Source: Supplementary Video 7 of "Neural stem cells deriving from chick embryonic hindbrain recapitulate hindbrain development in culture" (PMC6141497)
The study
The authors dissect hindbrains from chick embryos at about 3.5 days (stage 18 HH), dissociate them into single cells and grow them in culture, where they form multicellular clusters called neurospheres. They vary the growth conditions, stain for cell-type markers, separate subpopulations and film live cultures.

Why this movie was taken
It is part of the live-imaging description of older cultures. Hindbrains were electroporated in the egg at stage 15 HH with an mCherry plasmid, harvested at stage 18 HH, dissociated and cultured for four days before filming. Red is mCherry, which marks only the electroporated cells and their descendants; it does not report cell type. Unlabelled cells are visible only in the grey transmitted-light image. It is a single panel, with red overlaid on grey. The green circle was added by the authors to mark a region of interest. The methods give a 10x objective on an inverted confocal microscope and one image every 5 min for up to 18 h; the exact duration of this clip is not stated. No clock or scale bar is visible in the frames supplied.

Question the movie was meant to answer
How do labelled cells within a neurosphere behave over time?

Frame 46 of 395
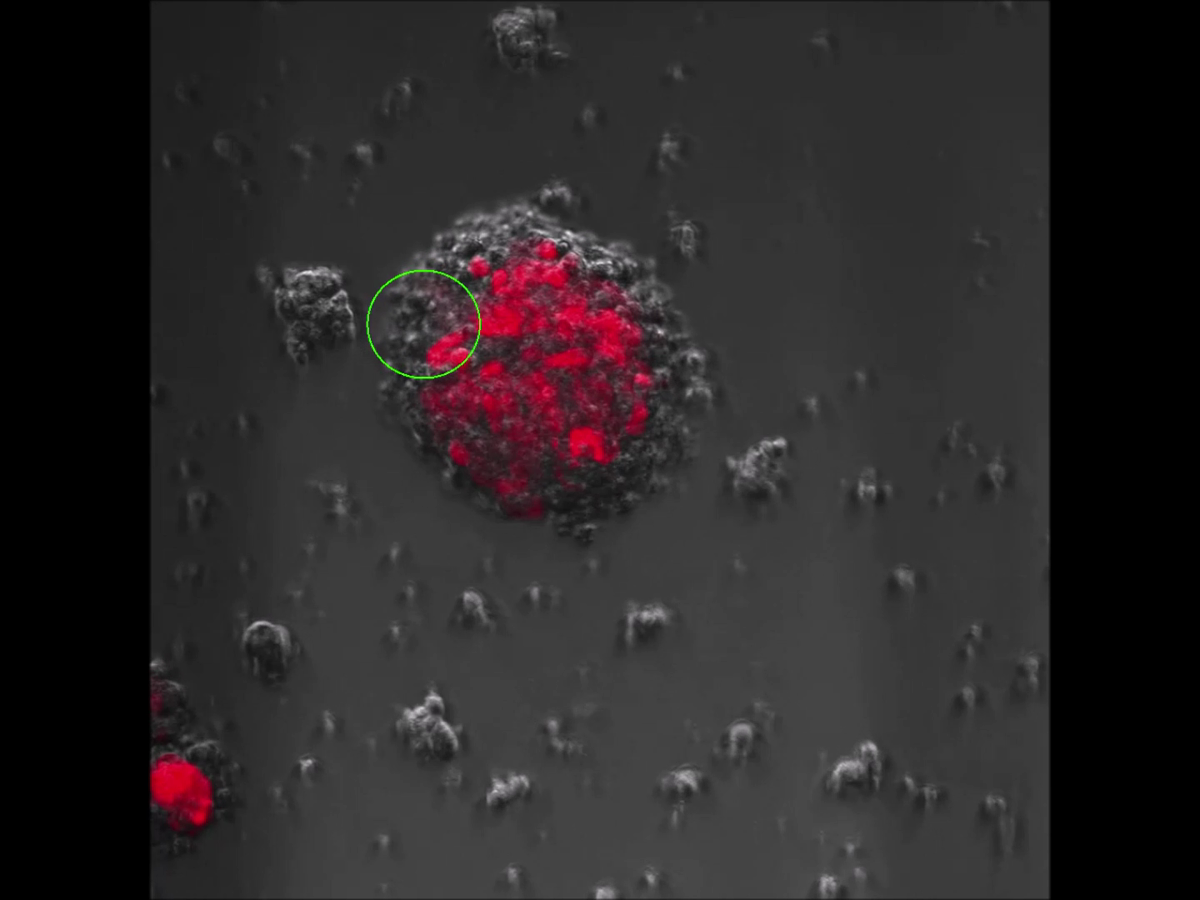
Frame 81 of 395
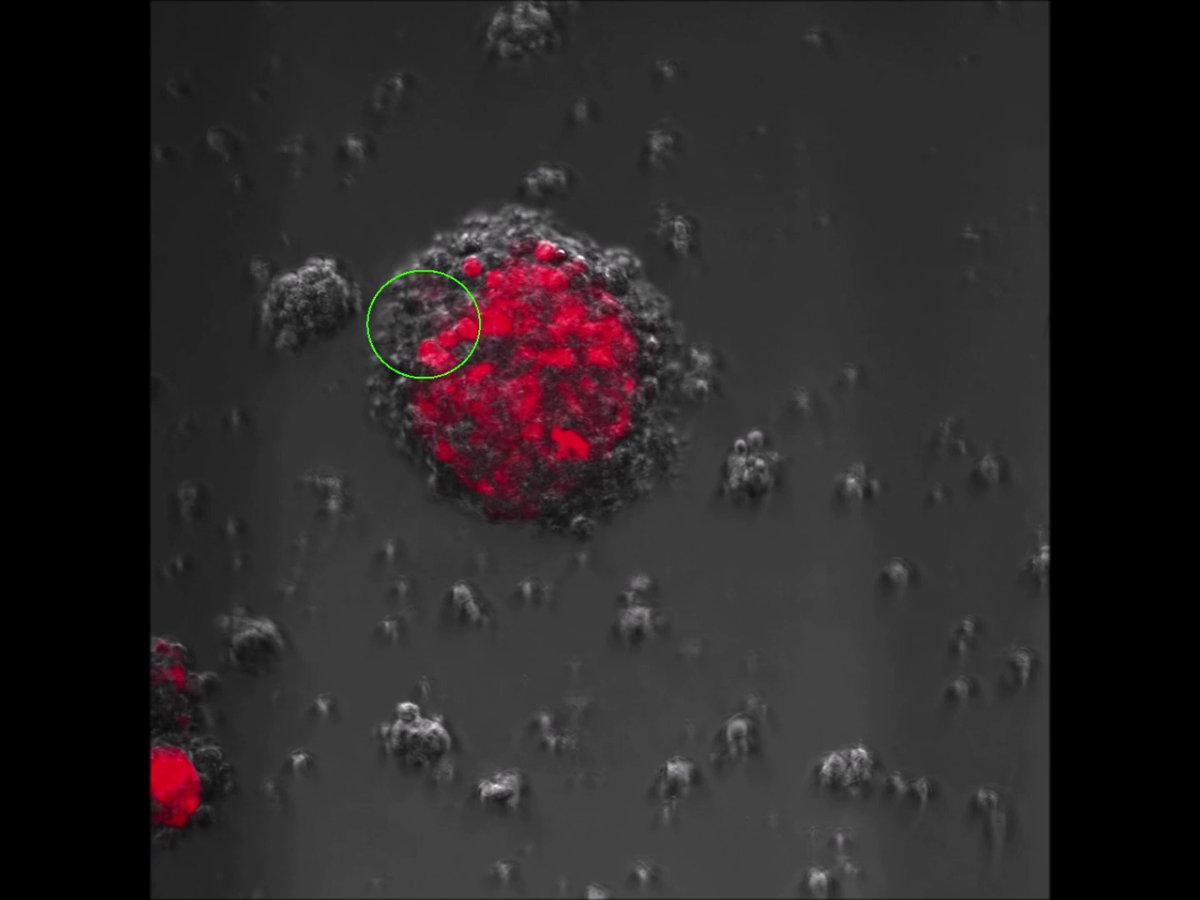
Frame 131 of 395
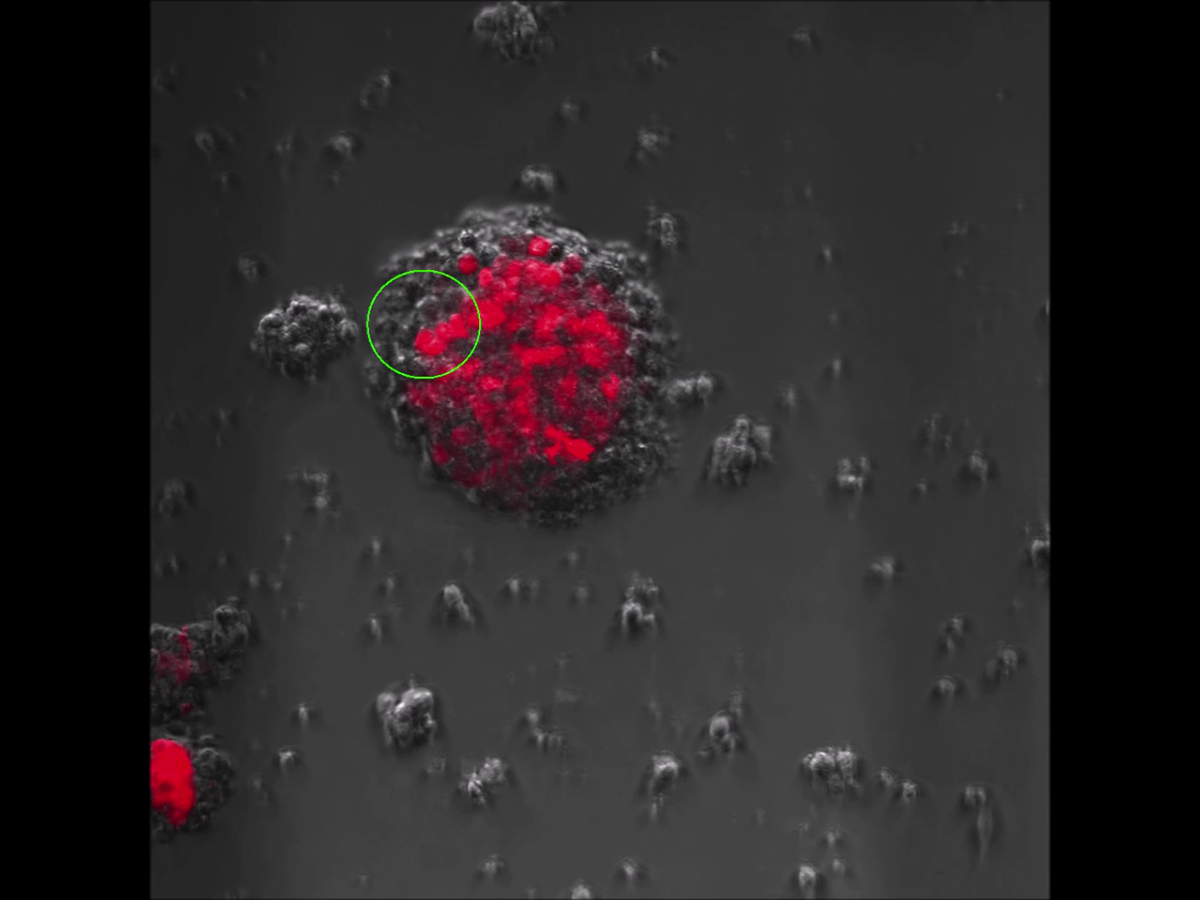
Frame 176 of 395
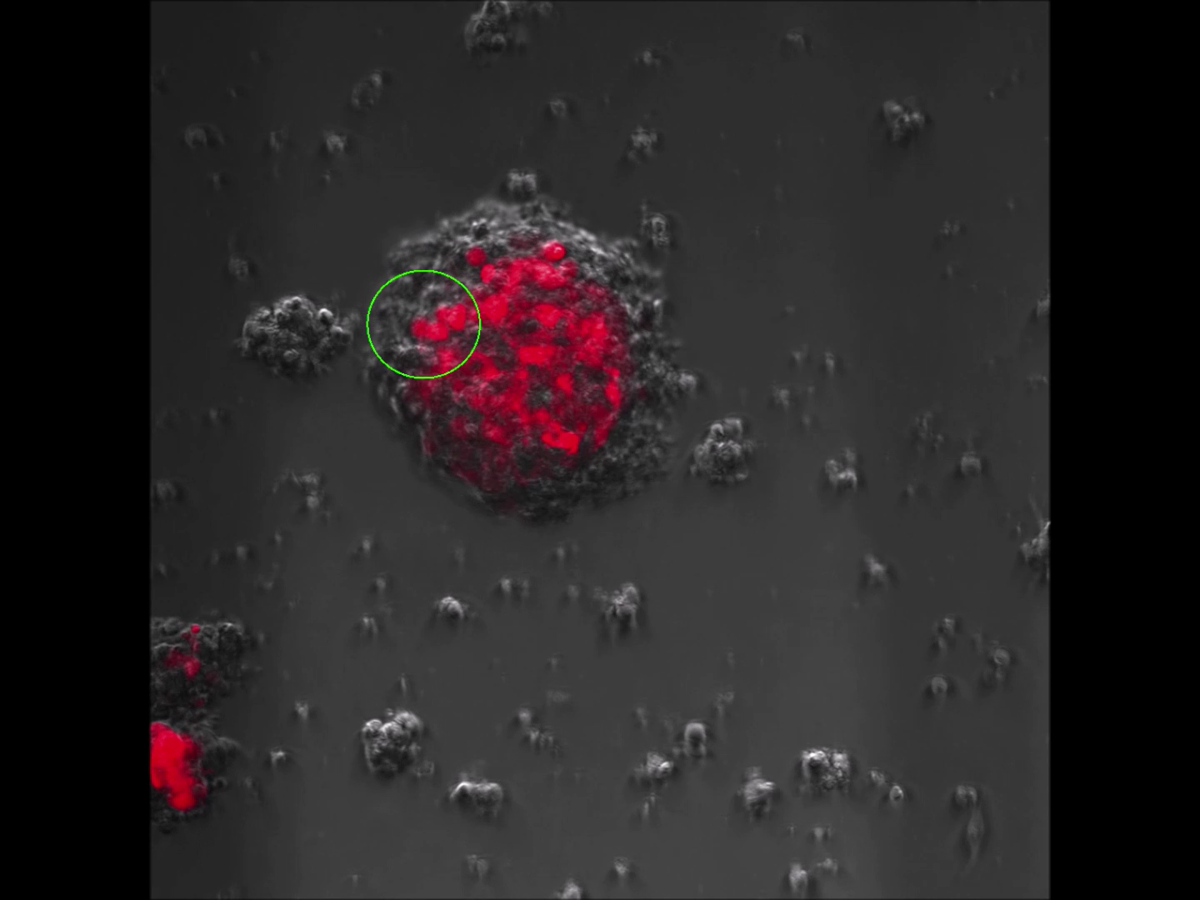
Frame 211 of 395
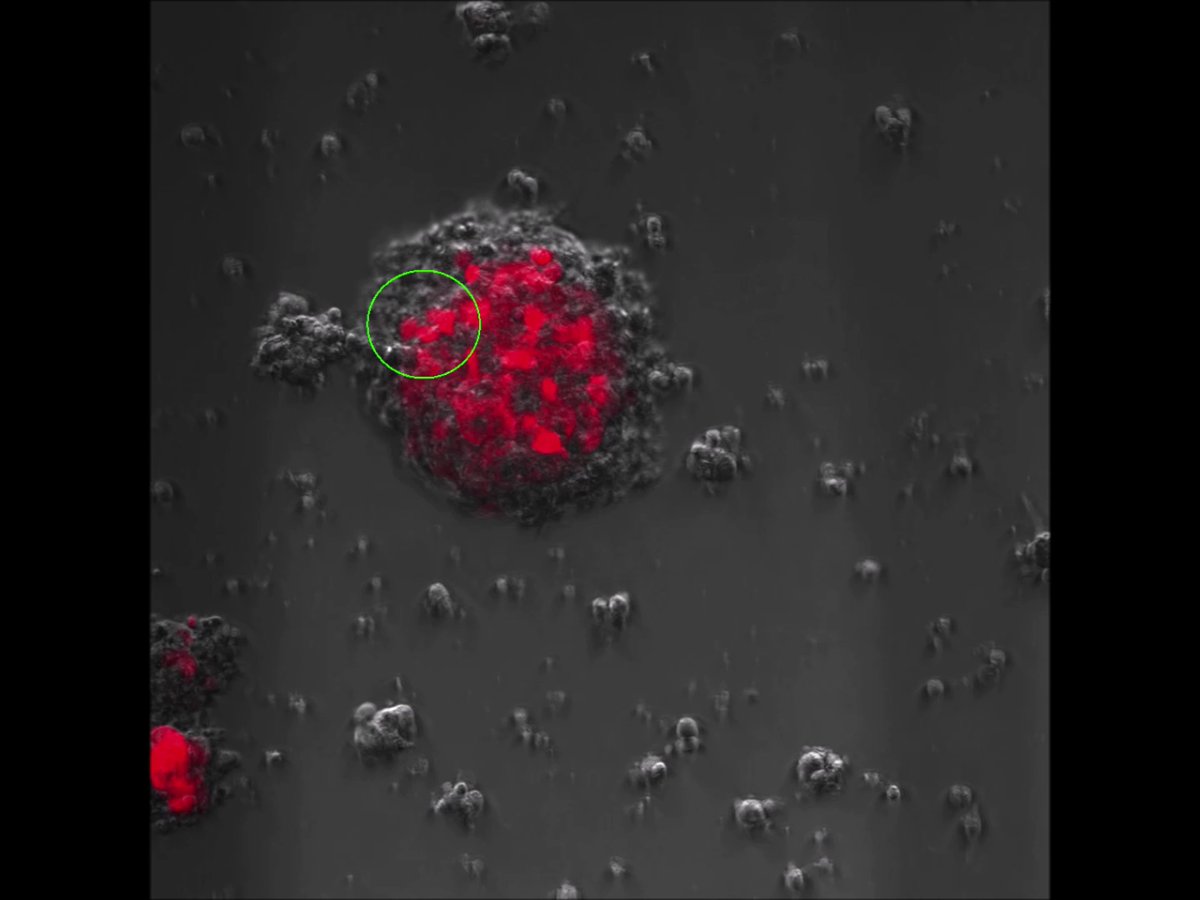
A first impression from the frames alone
Repeated reach, hold and release by one unlabelled cluster, perhaps on a roughly regular schedule. The same cluster extends lobes toward the neurosphere again and again. It lies close near 45, is stretched toward the rim near 112-131, is attached near 186-221, touches again near 261-268 and nearly reaches the rim by 366-371, pulling back or rounding up between approaches. Even a contact of more than half an hour ends without fusion. Cohesive embryonic aggregates generally round up together once adhesion is established, so repeated release suggests either contact too weak to resist contractility or active repulsion (for example Eph-ephrin signalling, a guess). The spacing of about 70-100 frames (roughly 1.2-1.7 h at about 1 min per frame) hints at a contractile or protrusive cycle, but there are too few events to call it periodic.

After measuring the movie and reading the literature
Cell clump touches neurosphere, then lets go twice
In one movie, one small unlabelled clump of chick hindbrain cells stuck to a large neurosphere for about 50 minutes, let go, touched it again for about 15 minutes and let go again without merging, with no detectable rhythm or aimed reaching.

What could not be tested comes first: the movie has no measure of force, adhesion or depth, no inhibitor and no freely floating tracer, so the cause of release is inferred. Everything below is one clump beside one neurosphere.

The movie holds about 79 distinct images, each shown five times, about 6.5 h if the 5-min interval in Methods applies. Debris stuck to the dish drifts smoothly with the stage while the clump moves up to 40 px between images, so its motion is real.

Two contact-and-release events are real. The clump is joined to the rim in ten successive images (184-229, about 50 min) by a neck roughly one cell wide, and has sprung back by 234. It touches again for three images (259-269, about 15 min), is off by 279, and later comes within 4 px at 369. It does not fuse. Earlier one- or two-image joins lie within mask error, and the "approaches" before about frame 129 are near passes.

The bolder parts fail. The farthest tip points at the neurosphere in 24 of 79 images against 20 expected, and reach is equal toward and away. One measure goes the other way: the long axis lies near the sphere line in 37 of 46 elongated images, though this cannot tell toward from away. No period exceeds correlated noise (p 0.6-0.8), though weak cycles could be missed.

Three of five other unlabelled clusters move with similar steps of about 7 px per image; two are quieter, and this clump ranges farther and jumps more than any of them. So ordinary jostling accounts for most, not all, of what is measured. After both releases the clump lies against a stationary particle on its far side that later disappears from its place, but it was also beside that particle early on without any contact.

I infer that a restless aggregate makes narrow contacts and loses them when its own motion, or a second anchor, wins. Repulsion and fluid flow are not excluded.

In S4 a GFP aggregate touches its neighbour, parts and touches again (by eye); in S5 touching pairs fuse or stay joined. The paper reports separation and fusion but says nothing of this clump, which Fig. 3A crops at its edge. The nearest opened paper describes neurospheres as motile and prone to fuse and single-cell bonds as irreversible within seconds; epithelial contacts are known to be reversible. What is left as new is one aggregate contact lost after about 50 min: an extra instance of a known kind.

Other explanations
1. Active contact repulsion (Eph-ephrin or similar): about 8%. For: abrupt recoil in 2 of 2 releases. Against: the clump returned after both (one 15-min touch, one approach to 4 px). Untested: no marker or inhibitor.
2. Directed protrusion toward the sphere: about 5%. For: cell-sized lobe facing the rim at 164-229; long axis 37/46 near the sphere line. Against: tip direction at chance (24/79).
3. Intrinsic contractile cycle: about 2%. Against: no period above AR(1) noise; only 2 release events, too few to test well.
4. Fluid motion, convection or handling moving a floating clump, as sole cause: about 10%. For: blur within some images (374, 389); quieter controls could be the ones stuck to the plate. Against: body deforms and remodels, nearby debris is static, but that debris is stuck down and cannot test flow. Correlation of movement between clusters was not measured.
5. Overlap in projection without contact: about 5%. Against: thin neck for 10 images then recoil; weaker for 259-269. Depth untested.

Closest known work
PMC3367915 (opened), nearest: neural stem cells and neurospheres; cites time-lapse work showing motile neurospheres that fuse and filopodia that attach to and detach from the substrate; single-cell adhesion reported irreversible after about 5 s. Left as new: one aggregate pair whose contact of about 50 min was lost.
PMC6141497 (source, opened): same cultures, reports separation and fusion as kinds of event; differs in not describing repeated contact and release by one pair.
PMC3422298 (opened): MDCK cells collide, adhere and detach, contact lifetimes about 200-600 min, shorter on stickier substrate. Differs: single epithelial cells.
PMC3046958 (not opened, abstract opening only): ephrinB/EphB contact-induced detachment at an embryonic germ-layer boundary; a lead only.
PMC7387529, PMC9461702 (not opened): spheroid fusion on contact; leads only.

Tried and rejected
First segmentation lost the clump in 41 of 79 images; replaced by markers carried forward and a tighter mask. Loose-mask contact runs (9) were inflated by blur halo and not used. Periodicity, aimed-tip and stage-drift explanations were tested and not supported. The early 'approaches' before about frame 129 are near passes at 10 px or more, not touches. The right-hand cluster nears the sphere late but completes no touch-release cycle. Not run: correlation of motion between clusters, tip direction in control clusters, tracking of the satellite, power of the period test for weak cycles, any intervention.

